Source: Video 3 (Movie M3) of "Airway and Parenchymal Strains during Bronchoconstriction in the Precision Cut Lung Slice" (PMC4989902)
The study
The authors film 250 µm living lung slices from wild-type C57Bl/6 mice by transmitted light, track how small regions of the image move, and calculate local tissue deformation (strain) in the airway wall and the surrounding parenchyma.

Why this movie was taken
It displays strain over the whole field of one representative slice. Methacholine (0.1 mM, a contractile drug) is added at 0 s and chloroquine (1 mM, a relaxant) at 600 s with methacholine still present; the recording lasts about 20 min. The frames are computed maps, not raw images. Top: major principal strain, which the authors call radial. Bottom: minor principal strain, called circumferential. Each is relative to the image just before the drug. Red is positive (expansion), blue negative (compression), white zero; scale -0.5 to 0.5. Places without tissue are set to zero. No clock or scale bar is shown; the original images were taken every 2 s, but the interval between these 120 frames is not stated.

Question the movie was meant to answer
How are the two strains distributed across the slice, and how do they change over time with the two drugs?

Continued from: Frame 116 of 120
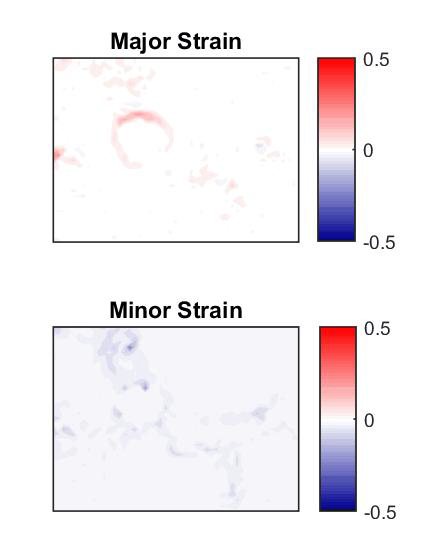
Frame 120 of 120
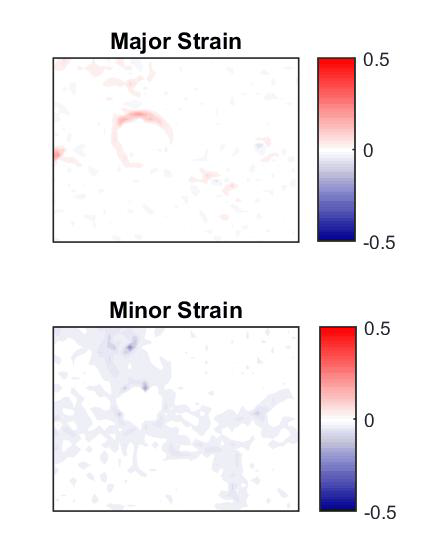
The airway ends the recording largely relaxed but not back at its starting shape: its lumen stays near 91% of its original area in the bright-field film, with no real change over this interval. The upper margin keeps weak radial stretch, its right-hand point of circumferential shortening persists, and the lower-right arc still barely stretches. Residual methacholine tone and incomplete viscoelastic recoil both remain possible; neither myosin activity nor calcium is measured here.

Faint parenchymal shortening spreads abruptly at frame 118, as the lumen loses its false tint, and again at frame 120, while the darker cores at the smaller foci fade. Opposite changes in weak and stronger signal point to shifting contour steps, not renewed contraction. The band to the right-hand focus nearly rejoins the airway for the same reason.

The unrelaxed spot near the field edge, inside the cuffed vessel above the airway, also persists, so it cannot be counted as airway muscle tone. Across the movie, contraction was fast at first and then crept on for minutes, relaxation began about as fast but stayed incomplete, and the strongest radial strain stayed on the side of the wall away from the large neighbouring vessel.

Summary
Airway smooth muscle shortens around the lumen while wall and attached alveolar septa resist. Methacholine is known to drive this through muscarinic receptors, calcium and myosin, none of which is measured here. The slice is flat through frame 7; a small structure below the airway starts at frame 8 and the airway at frame 9. In the bright-field film of the same slice the lumen falls to 56% of its starting area by frame 15, then creeps on to about 41% by frame 62. Circumferential shortening almost rings the lumen, deepest on the upper margin. Radial stretch forms a crescent over the upper and left margins, near the top of the scale, and keeps growing at the lower left.

From frame 63 the airway relaxes, first at the ends of the crescent, then along its upper margin. The lumen is back to 83% by frame 71 and levels at about 91%. If the frames evenly span 20 minutes (about 10 s each), relaxation starts near 620 s, fitting chloroquine at 600 s, but no clock confirms this. Relaxation began about as fast as contraction but was incomplete.

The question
Largely answered for this slice. Strong radial stretch stays close to the airway, mostly within the dark collar around the lumen, and is one-sided. Circumferential shortening nearly encircles the lumen and extends weakly into parenchyma, farthest above and left, and along a band to a smaller lumen (frames 24 and 35). Both strains rise quickly (frames 9–19), grow slowly to frame 62, then fall from frame 63 (frames 63–86) toward a residue (frame 120). Low strain does not mean no load: the displacement map shows alveolar tissue moved about 20 µm even at the left field edge near the end of contraction.

Airway-centred pattern and time course are clear. Faint parenchymal strain is not, because contour steps shift near zero, and peak stretch may exceed the scale. Without drug marks or a no-drug control, chloroquine's effect is inferred from timing. One slice cannot show how typical this is.

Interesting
First, the lower-right airway arc shortens circumferentially with little radial stretch, throughout contraction and relaxation. In bright field it borders a large vessel in a loose cuff, and the lower and lower-right wall moves inward much less than the upper and left wall. The neighbouring tissue is drawn along rather than stretched, so the vessel and cuff probably cause the asymmetry; thickening out of plane is also possible. Other slices with and without a vessel on one side, 3D imaging and staining for muscle and collagen would test this.

Second, the right-hand and lower foci sit at two small lumens that narrow, to about 30% and 55–60% of their area, and reopen with the airway. They are probably airway branches, though staining is needed to exclude contractile vessels. The abrupt map changes at the right-hand focus at frames 24 and 63 are probably tracking effects, since its lumen is barely wider than the tracking grid.

Third, upper-margin strain persists to the end, perhaps from residual methacholine tone or unrecovered tissue shape. The lumen confirms the residue. A nearby spot that deepens during relaxation lies in a cuffed vessel, beside alveolar tissue that has not fully moved back, which favours incomplete recoil at that site. Confidence in a muscle cause is low. Wash out methacholine or block myosin, and run untreated slices.

